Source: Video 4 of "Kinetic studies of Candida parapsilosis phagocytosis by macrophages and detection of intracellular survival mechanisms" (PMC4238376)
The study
The authors use live cell video microscopy to follow how mouse and human macrophages interact with the yeast Candida parapsilosis, compared with C. albicans and C. glabrata.

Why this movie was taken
It is one of a set of examples of individual encounters between macrophages and fungus. Mouse J774.1 macrophages (the related figure legend says J774.2) were mixed with live C. parapsilosis CLIB 214 carrying GFP under a constitutive promoter, at about 3 fungal cells per macrophage, at 37°C with 5% CO2. Green is the GFP of the fungal cells; the grey image is transmitted light and shows macrophages and fungi. The methods describe LysoTracker Red for acidic compartments, but no red is evident in the two frames seen. Single panel, spinning disk confocal, 40x oil objective. The number at upper right runs from 0 to 299; the matching figure gives such numbers in minutes, so about 1 min per frame. Scale bar 10 µm.

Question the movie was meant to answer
What happens to the fungal cells and to the macrophages over the time they are together?

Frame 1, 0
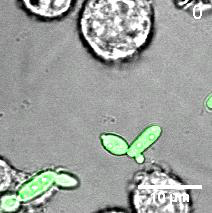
This is a contest between a phagocyte and a dividing yeast. J774 macrophages are known to recognise fungal wall sugars, such as β-glucan and mannans, through receptors including dectin-1. Actin then pushes the membrane around the particle, and the sealed phagosome normally acidifies and fuses with lysosomes. C. parapsilosis grows by budding and can form elongated pseudohyphal cells, so each yeast may be taken up, killed, or left to multiply, inside or outside its host. Constitutive GFP marks the fungal cytoplasm; its loss would suggest fungal damage, though acidity can also dim GFP.

At the start, the fungi look intact and are already growing. A joined pair, one cell oval and the other elongated, lies free between macrophages with evenly distributed GFP, and the elongated cell carries a small bud, so it has entered a division cycle. The nearest macrophage has a ruffled, blebby margin just short of that bud, probably active membrane, though contact is not evident. Elsewhere a chain of about three yeasts already lies against or partly within another macrophage, whose membrane flanks the middle cell while the end cell projects outward; one image cannot show whether this is attachment or unfinished engulfment. The large macrophage on the pair's other side is rounded, with no fungus visibly inside.

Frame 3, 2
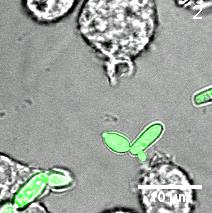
The large macrophage has polarised, pushing membrane out on the side facing the yeast pair. Within a minute its rounded edge throws out two diverging arms, and by the second they curve around a small fluid space, while the cell body tapers toward them. Such fast, few-micrometre protrusions are typically built by branched actin growth. With no yeast inside it, this cup resembles a macropinocytic ruffle. It might be a response to soluble fungal cues, but two minutes cannot separate that from random probing; several micrometres still separate it from the pair.

The nearer macrophage keeps remodelling its ruffles beside the bud, and its membrane now appears to meet the bud tip, so first contact is likely. The pair swings slightly but is not yet enclosed, and its GFP remains even, with no sign of damage. The yeast chain shifts along with its macrophage, supporting firm attachment; the rim around its end cell could be wrapping membrane or a focus effect.

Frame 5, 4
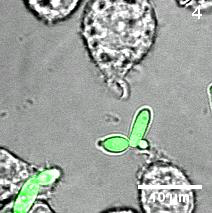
The large macrophage is now migrating toward the yeast pair rather than just ruffling. Its cytoplasm pours into a narrowing front that advances about 3 to 4 µm in two minutes, while the arms at its tip are rebuilt each minute, leaving one hooked fold. Advance sustained behind a short-lived ruffle favours directed movement over the random probing I left open, though the attractant, perhaps a soluble fungal product, is a guess. The gap to the elongated yeast shrinks to roughly 4 µm, partly because the pair turns.

The pair rotates as a rigid unit, so its cells remain joined. The smaller macrophage's thin ruffles reach the bud and may be levering it, but a free yeast nearby also turns, so passive motion is possible. The pair is still not enclosed.

The chain's end cell is drawn about 2 µm toward its macrophage, and fringed membrane replaces the clear rim, suggesting that rim was largely optical and that wrapping is now under way. Its GFP persists, so there is no sign of killing.

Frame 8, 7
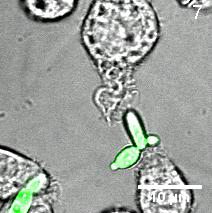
Two macrophages are now competing for the same yeast pair from opposite ends. The large one sends a thin process to the elongated cell's free tip within the first minute. It then rebuilds this into branched projections and finally a lobed ruffle beside the tip, with vesicle-bearing cytoplasm following into a narrow neck. Reaching the yeast supports directed pursuit. Actin probably drives the front while contraction squeezes the rounded body behind it, but no cup encloses the yeast yet.

The smaller macrophage briefly fans out thin ruffles, then advances a broad front into the notch between the bud and the oval cell. The pair turns about 35° further as a unit and seems to tilt; its dark outlines and paler interior reflect focus, not GFP loss. The knob on the oval cell's far end now looks like a small bud, so both cells are probably dividing.

The other macrophage draws the chain's end cell in by almost 2 µm, and its margin now appears to run outside that cell, so engulfment is nearing completion. GFP persists.

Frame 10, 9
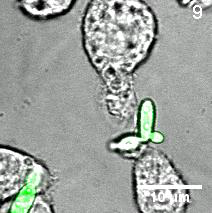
The large macrophage is moving from the tip of the elongated yeast to its side. Its lobed ruffle briefly becomes a curved lip against the tip, then collapses. Granular cytoplasm fills the front, and a thin sheet seems to run along the yeast's flank toward the joint with the oval cell. This suggests spreading along the wall, probably actin-driven and receptor-guided, but no cup closes.

At the other end, membrane folds flank the oval cell by clock 8. The one beside the smaller macrophage persists, so that cell may be starting to wrap it, although tilt out of focus also thickens outlines and pales GFP. The pair, still joined, now swings back by about 25°, undoing part of its earlier turn, and its tip shifts about 3 µm to the other side of the large macrophage's front. A reversal within two minutes suggests opposing pushes or pulls from the two hosts rather than steady drawing in by one.

The chain's end cell now lies beneath a band of host cytoplasm, strengthening the case for internalisation there, though phagosome sealing cannot be seen. A clear vacuole appears nearby, perhaps a macropinosome. GFP persists, giving no sign of killing.

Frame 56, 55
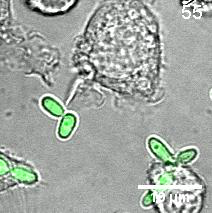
The smaller macrophage wins the contested pair but does not secure it, and the yeasts keep dividing in its grip. From about clock 11 to 19 both hosts hold the elongated yeast, the large one spreading ruffles over its free end; the large one then draws back by clock 24 while the smaller spreads around every cell. Meanwhile the elongated cell's bud grows from about 2 to nearly 4 µm and the oval cell's bud also enlarges, leaving a four-cell branched cluster. Host membrane flanks most of the cluster at clocks 20–30, retreats at 32–40, returns at 42–50 and retreats again by 52. Each exposure comes as the host rounds up, so contraction probably strips membrane from a shape too wide to close around, although tilt may exaggerate it.

The large macrophage, with no yeast visible inside, flattens and from about clock 47 ruffles on another flank, beside a drifting yeast pair. A narrow process then lengthens over about three minutes to the pair's joint, probably making contact; another macrophage's ruffles approach too.

The original chain's end cell appears to project from its host's margin again at about clocks 21–25. A tapered macrophage holds the chain's far end, where the outermost yeast stands bare at about 45–49 before membrane creeps back along it. All retain GFP, so there is no sign of killing.

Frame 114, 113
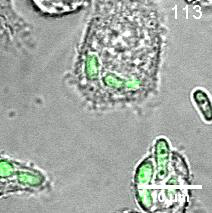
The large macrophage engulfs its second target, and one of the captured yeasts then buds inside it. Within a minute of the process reaching the joint, the pair is drawn about 2 µm closer. It swings out of focus among the ruffles until about clock 61, while the rival macrophage's ruffles come close and then withdraw, slides under the margin at 62–65, and lies within the cytoplasm by 67, about ten minutes after contact. By clock 70 its two cells have parted, neither with a visible bud. One puts out a small GFP-positive bud at 72–74, which reaches about 1.3 µm by 86 and 2–2.5 µm by 104–113, so this division begins after uptake. The other yeast, now lone, shows no bud.

The smaller macrophage still struggles with its branched cluster. The oval yeast and its daughter jut out as an arm of about 6 µm until roughly clock 84, and the elongated yeast is bared at 73–80; most of the cluster is inside by 104. Between 107 and 108 the elongated yeast swings outward and protrudes by about 3 µm as the host rounds up, and ruffles begin to cover it again by 113. Incomplete closure or partial expulsion could explain this, as could a tilted cell turning into the focal plane.

GFP persists in all the held yeasts; its fluctuations follow focus, so killing is not evident.

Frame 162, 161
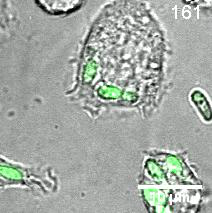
The second captured yeast now divides inside the large macrophage too. The lone yeast has no visible bud at clock 113, but by about 124 it carries a narrow-necked, GFP-positive one on the end nearer the cell body, nearly an hour after uptake. The bud is about 1.5 µm long and hardly enlarges by 161, although it often lies out of focus. Its neighbour's bud, begun earlier inside this host, lengthens from about 2–2.5 to 3 µm by about clock 127, then stops enlarging and stays attached at a narrowing neck. Siblings in one host are thus at different stages; mother and daughter yeasts normally bud out of step, which may be why.

The smaller macrophage covers its protruding yeast again by about 114–117, and at 161 host membrane runs beyond the outermost yeasts, so the exposure was reversible, although phagosome sealing cannot be seen. At about 157–159 a faint small GFP-positive cell shows at the inner end of one of its oval yeasts, perhaps a bud. All three hosts still ruffle, and the tapered one pushes folded membrane several micrometres beyond its yeast, so phagocytosis has not visibly disabled them.

GFP inside hosts brightens and dims along with that of the free yeast, pointing to focus rather than killing. That free yeast stays uncaptured and shows no bud.

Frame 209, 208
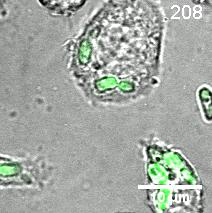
Engulfed yeasts appear to be growing in all three hosts, so uptake has still not sterilised this encounter. In the large macrophage, the lone yeast's bud has lengthened from about 1.5 to 2–2.5 µm and fills with GFP when in focus. Its neighbour's daughter stays attached at a sharp neck and remains about 3 µm long, so growth inside one host is uneven.

The tapered macrophage's yeast puts out a small GFP-positive cell at the end toward the ruffles from about clock 183–185. It sits on a clear neck by 203 and measures about 1.5–2 µm by 208, so this is very probably a new bud. In the smaller macrophage, the small cell at the end of an oval yeast enlarges along the flank from about 1.5 to 3 µm by clock 204, again fitting bud growth. The profile in this host's pointed tip is probably the end of the long yeast it already held, recognisable by its vacuoles, with the oval yeast lying across its middle.

Host membrane still surrounds these yeasts and all three hosts keep ruffling, so neither escape nor host lysis is evident. GFP persists, varying together in captive and free yeasts. The free yeast remains unbudded, so growth here does not simply track escape from phagocytosis.

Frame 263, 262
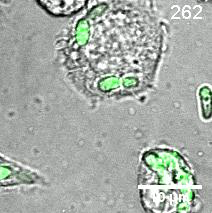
Fungal division inside the macrophages is outpacing any visible killing. In the large macrophage, the lone yeast's bud has lengthened from about 2–2.5 to nearly 4 µm, most of it by about clock 230, and it approaches its mother in length. Its GFP shows clearly when in focus, confirming a cytoplasm-filled daughter. The joined pair still lies together with a sharp neck and an almost unchanged smaller cell, so after its early bud it may be arrested, or finished dividing but not separated.

In the tapered macrophage, the small cell now appears about 2.5–3 µm long, consistent with bud growth. The smaller macrophage's pointed tip has become broad and rounded because a large oval yeast, which lay along one side until about clock 233, has slid to the front by 245–261. The host is repacking its cargo, and the change of shape need not mean that growth is stretching it. Others stay packed along the opposite flank, where a small GFP-positive body near the margin from about 239 may be another bud.

The large macrophage still ruffles, and no host bursts. GFP persists, but viability of every yeast remains unproven. The free yeast still lacks a visible bud.

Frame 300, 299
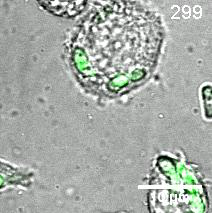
The lone yeast captured by the large macrophage has completed a division inside its host and separated from its daughter. The two lie end to end at clock 262, about 4 µm between centres. At about 271–275 the mother turns aside and a gap opens, and by the end they are about 8 µm apart with host cytoplasm between. Septum breakdown probably freed the daughter before host movement pulled them apart. In the last few minutes, a small GFP-positive projection appears at the mother's opposite end, possibly a new bud, though focus shifts leave this tentative. The joined pair stays attached, with little growth.

The large macrophage has rounded up but still ruffles. The smaller one's broad tip narrows again as its yeasts realign, showing that they still move inside it. The tapered host's tip extends and draws back by a few micrometres within minutes, so it is still active.

GFP varies in captive and free yeasts alike, so the late dimming reflects focus. The recording ends without visible killing, escape or host lysis.

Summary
Macrophages hunt and capture budding yeasts here, and the yeasts keep dividing after capture. At clock 0 a budding pair lies free, while a chain already touches a host. By clock 2–7 a rounded macrophage polarises, probably through actin assembly, and reaches the pair as a smaller macrophage contacts its other side. Both hold it at about 11–19; then the large one withdraws.

The smaller macrophage keeps the pair, which grows into a four-cell branched cluster. It covers and loses the cluster repeatedly: exposed at 32–40, 52–59, 73–80 and 108–112, re-covered between, and held inside from about 117. The large macrophage reaches a second pair at 55 and has engulfed it by about 67. The pair's two cells part by 70. One buds at 72–74, and its daughter reaches about 3 µm by 127 but never separates. The other buds by about 124; its daughter nears 4 µm by 262 and separates at about 271–275. No lasting escape, bursting or fungal GFP loss beyond focus-related changes is evident.

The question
The movie answers partly. Most yeasts in view are captured, and uptake does not stop growth: both yeasts of the second pair start buds only after engulfment (72–74, 124), and one completes division. A bud also appears in the tapered host at about 183–185 and probably another in the smaller host (157–204). The macrophages survive without visible lysis to clock 299, and keep ruffling.

Fungal killing is not seen but cannot be excluded: retained GFP does not prove viability, and the free yeast used for comparison may itself be unhealthy. No acidification signal is evident, phagosome sealing cannot be seen, and a few cells cannot give rates.

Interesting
Two yeasts in one host divide on different schedules. The first intracellular bud gains about 2 µm in 50 minutes, close to the bud in the partly exposed cluster (about 2.5 µm in 50), then stops. The second starts 50 minutes later and grows less than half as fast. The late start could be normal mother–daughter asymmetry, and the slowing could be phagosome maturation; C. glabrata is known to replicate in non-acidified phagosomes (PMC4006850). Fairly sure of the timing, unsure of the cause; test with acidification and viability dyes in z-stacks, scored per yeast.

Enclosure of the branched cluster seems reversible, and each loss comes as the host rounds up. Its shape may block cup closure while contraction strips the membrane back; membrane also retracts from partly engulfed C. albicans hyphae (PMC3430864). Moderately sure, since tilt could mimic protrusion; test with a membrane reporter and a cell-impermeant wall dye, comparing single and branched yeasts.

The large macrophage's advance (2–7) and its process to the joint of the second pair (55) suggest directed sensing. J774.1 cells home on C. albicans from over 15 µm, depending on wall glycosylation but not viability (PMC3305454). The direction is fairly convincing, a cue at the joint a guess; test with mannosylation mutants, dectin-1 blocking and β-glucan staining.

